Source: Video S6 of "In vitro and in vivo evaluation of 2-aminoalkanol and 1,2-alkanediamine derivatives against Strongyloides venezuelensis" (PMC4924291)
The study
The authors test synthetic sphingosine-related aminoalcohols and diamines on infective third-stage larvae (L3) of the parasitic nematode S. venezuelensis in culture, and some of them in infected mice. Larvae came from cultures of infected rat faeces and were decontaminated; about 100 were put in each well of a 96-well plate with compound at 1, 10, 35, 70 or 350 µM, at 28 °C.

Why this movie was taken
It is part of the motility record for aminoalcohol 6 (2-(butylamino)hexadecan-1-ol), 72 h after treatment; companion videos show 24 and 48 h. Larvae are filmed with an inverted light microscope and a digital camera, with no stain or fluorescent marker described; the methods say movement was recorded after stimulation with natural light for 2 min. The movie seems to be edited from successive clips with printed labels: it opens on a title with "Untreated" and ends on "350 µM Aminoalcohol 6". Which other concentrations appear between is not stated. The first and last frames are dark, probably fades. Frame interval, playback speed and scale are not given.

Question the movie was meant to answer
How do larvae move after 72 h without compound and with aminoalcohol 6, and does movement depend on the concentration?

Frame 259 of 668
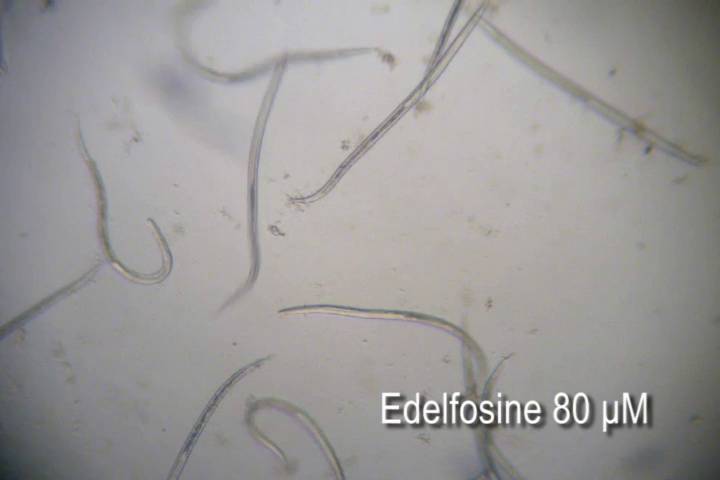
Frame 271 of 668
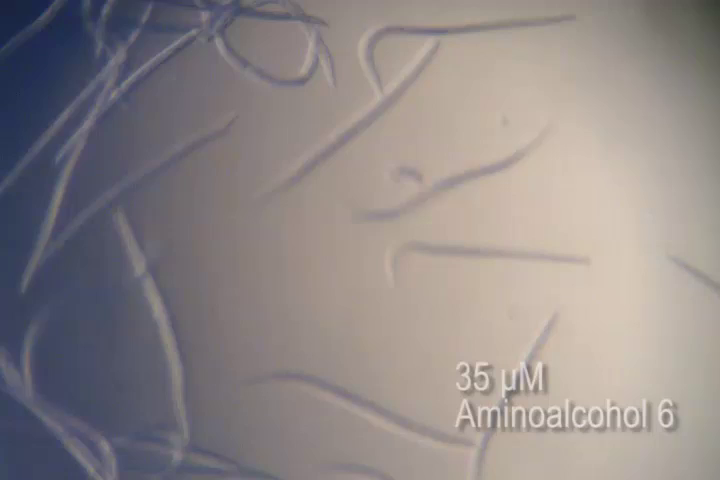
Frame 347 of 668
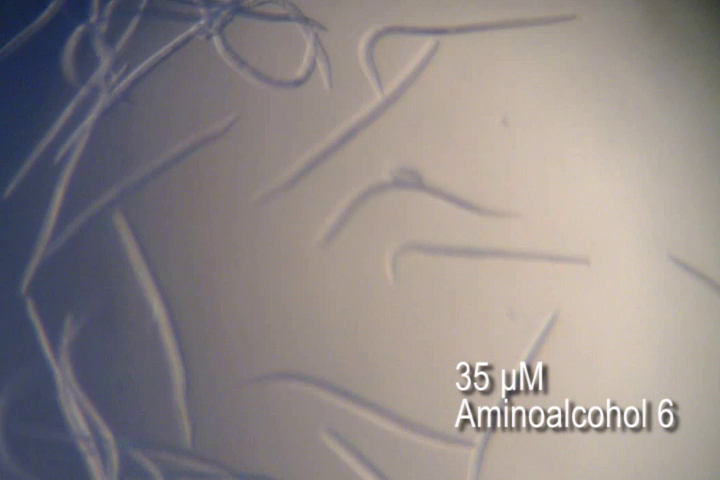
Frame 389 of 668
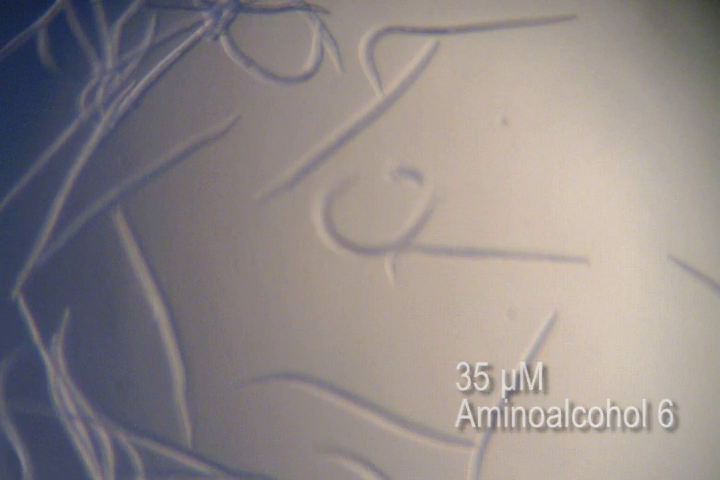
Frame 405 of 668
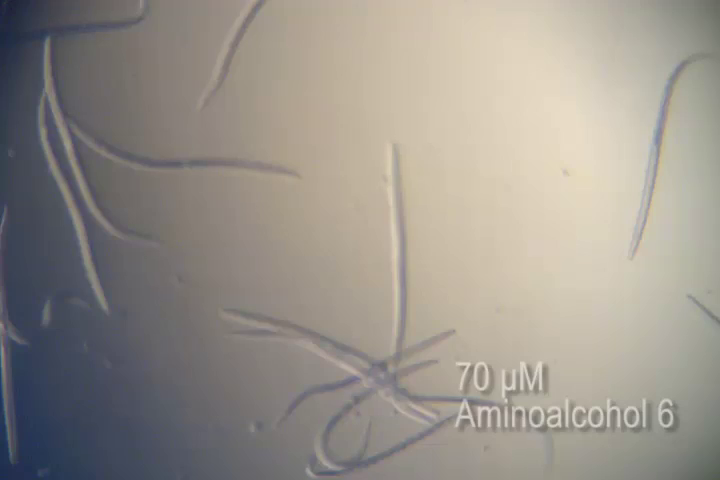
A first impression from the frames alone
The rhythmic thrash is lopsided: the deep C always opens to the same side, and the larva shifts steadily. Seen: the deep bends at frames 279, 331, 365 and 389 all open toward the same side. The opposite phase is only a moderate arch (347) or a shallow wave (382, 400). Over these C phases the base of the bend also moves progressively in one direction, away from the small fixed object it first surrounded, while neighbouring larvae stay in place. Notes 9-11 report the rhythm and weak displacement but not the bias. Inference: one muscle side, dorsal or ventral, may contract more strongly or yield less, so an uneven stroke could push the body sideways. This could be a partial drug effect, an ordinary turning bias, or a view of a three-dimensional stroke.

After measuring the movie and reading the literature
A swimming worm larva bends mostly one way
One parasitic worm larva kept in 35 µM of a test compound made all five of its deep bends toward the same side while swimming slowly headfirst and turning; lopsided swimming is already a measured trait in another nematode, and whether the compound caused it here is untested.

Not tested, stated first: whether the compound causes the bias, and which muscle side is involved. A blinded trace of all free larvae at each dose, with matched controls, cannot be made from these clips.

In the 35 µM aminoalcohol 6 clip at 72 h, one larva beats freely among nearly still neighbours. Tracing at two-frame spacing confirms its lopsided stroke. Five of five deep bends curve the same way (168-205 degrees between the ends), while the four opposite phases reach only +16 to -66 degrees. No kept frame shows a deep opposite bend, so the first reader's sampling did not create it.

The opposite half-wave is weak, not absent. Bends start at the left end and travel right, on top of a constant curvature; I infer that the left end is the head. Projected length does not fall in the shallow phase, which argues against a deep bend seen edge-on. The small fixed object is not a convincing block: the head passes across it, and the arch stays shallow once the body is clear.

The larva moves while the background stays put (no more than 0.15 px). The movement is mainly headward, about 56 px along the axis and 21 px sideways, with a turn of about 21 degrees toward the bend side (my arithmetic). This is slow forward swimming with a gradual turn, and sideways pushing is at most a minor part.

Other clips do not settle the cause. Strong bias appears in four of four treated larvae traced, this one included, and in none of three untreated beating larvae. But one of the three untreated larvae is moderately biased, the treated 24 h larva loses much of its bias late in its clip, and the 48 h and diamine larvae are not regular beaters. All were chosen because they could be traced, they mix compounds, doses and times, and the 72 h control clip is reused. Three of four other movies opened show such a larva; seven were not opened.

The source paper scores only whether larvae move. Its two figures show chemical structures and worm counts in mice. The trait is known: CeleST measures one-sided bending of swimming C. elegans as 'Asymmetry', random in side, and rising with age. I found no report for Strongyloides infective larvae in my searches.

Verdict: a real bias in one animal, a new case of a known kind, of low interest unless a controlled comparison shows that it depends on dose.

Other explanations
Causes (sharing the description above):
1) Individual or turning bias unrelated to treatment: ~60%. For: 1 of 3 untreated beaters moderately biased; CeleST treats side preference as a routine score, random in sign. Against: none of the 3 untreated beaters is as biased as this larva.
2) Partial compound effect: ~25%. For: 4 of 4 treated versus 0 of 3 untreated strongly biased. Against: larvae picked because traceable; two compounds, two doses, three times; one larva per clip; no blinding; late loss of bias in the 24 h larva.
Alternatives to the description:
3) View of a 3D stroke: ~7%. Against: no shortening in the shallow phase. Some end blur shows mild tilt.
4) Obstruction by the fixed object or neighbour: ~5%. Against: head crosses the object at 283-289; arch still shallow when clear of it at 375-379.
5) Drift or splice: <1%.
6) First reader's frame sampling: excluded at 2-frame spacing.
Uneven stroke pushing the body sideways: at most a minor part, ~21 px sideways versus ~56 px headward.

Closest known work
PMC4102393 (CeleST; passages opened), nearest. It scores Asymmetry of swimming C. elegans as average curvature per stroke, 'whether the animal bends more toward one side or the other', notes animals randomly favour left or right in relation to the camera, and reports that Asymmetry rises with age. Same: the same quantity in a swimming nematode. Differs: C. elegans adults and ageing. Left as new: only a single-animal example in a Strongyloides L3 in an aminoalcohol.
PMC4277086 (passages opened): C-shaped dorsal and ventral swimming bends travelling from the head toward the tail. Same: stroke shape and wave direction. Differs: no one-sided bias in the passages read.
PMC4653917 (not opened; abstract): gradual shallow turns in C. elegans acid avoidance.
PMC2729753 (not opened; abstract): thrashing assay without worm shape, also mentions parasitic nematodes.

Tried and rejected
Frame aliasing, drift, splicing, obstruction and foreshortening were tested and not supported. Automatic traces of the overlapping 24 h untreated pair joined the two larvae: the upper larva was hand-digitised at six frames; for the lower one, frames 79-87 (about -183 to -215 deg) were discounted as joined, and its top end is cropped in other frames, so its near-symmetry is approximate. Large negative values for the 48 h, 70 uM larva came from a hook at the trace end and vanished with stronger smoothing. Some traces of the 24 h, 35 uM larva ran into its neighbour; the bias was checked by eye. The 72 h untreated mid-field larva has some joined or blurred traces; its quoted extremes are approximate. A fourth untreated larva (72 h, lower left) coils deeply, traced with both signs (-278 and later +412 deg), but with gaps at 81-83 and 115-123, so end identity is uncertain and it is not counted among the beaters. The edelfosine larva was tangled with inconsistent traces and not interpreted. The 48 h untreated clip was too crowded to trace. No time base or scale is given, so no rate in Hz.

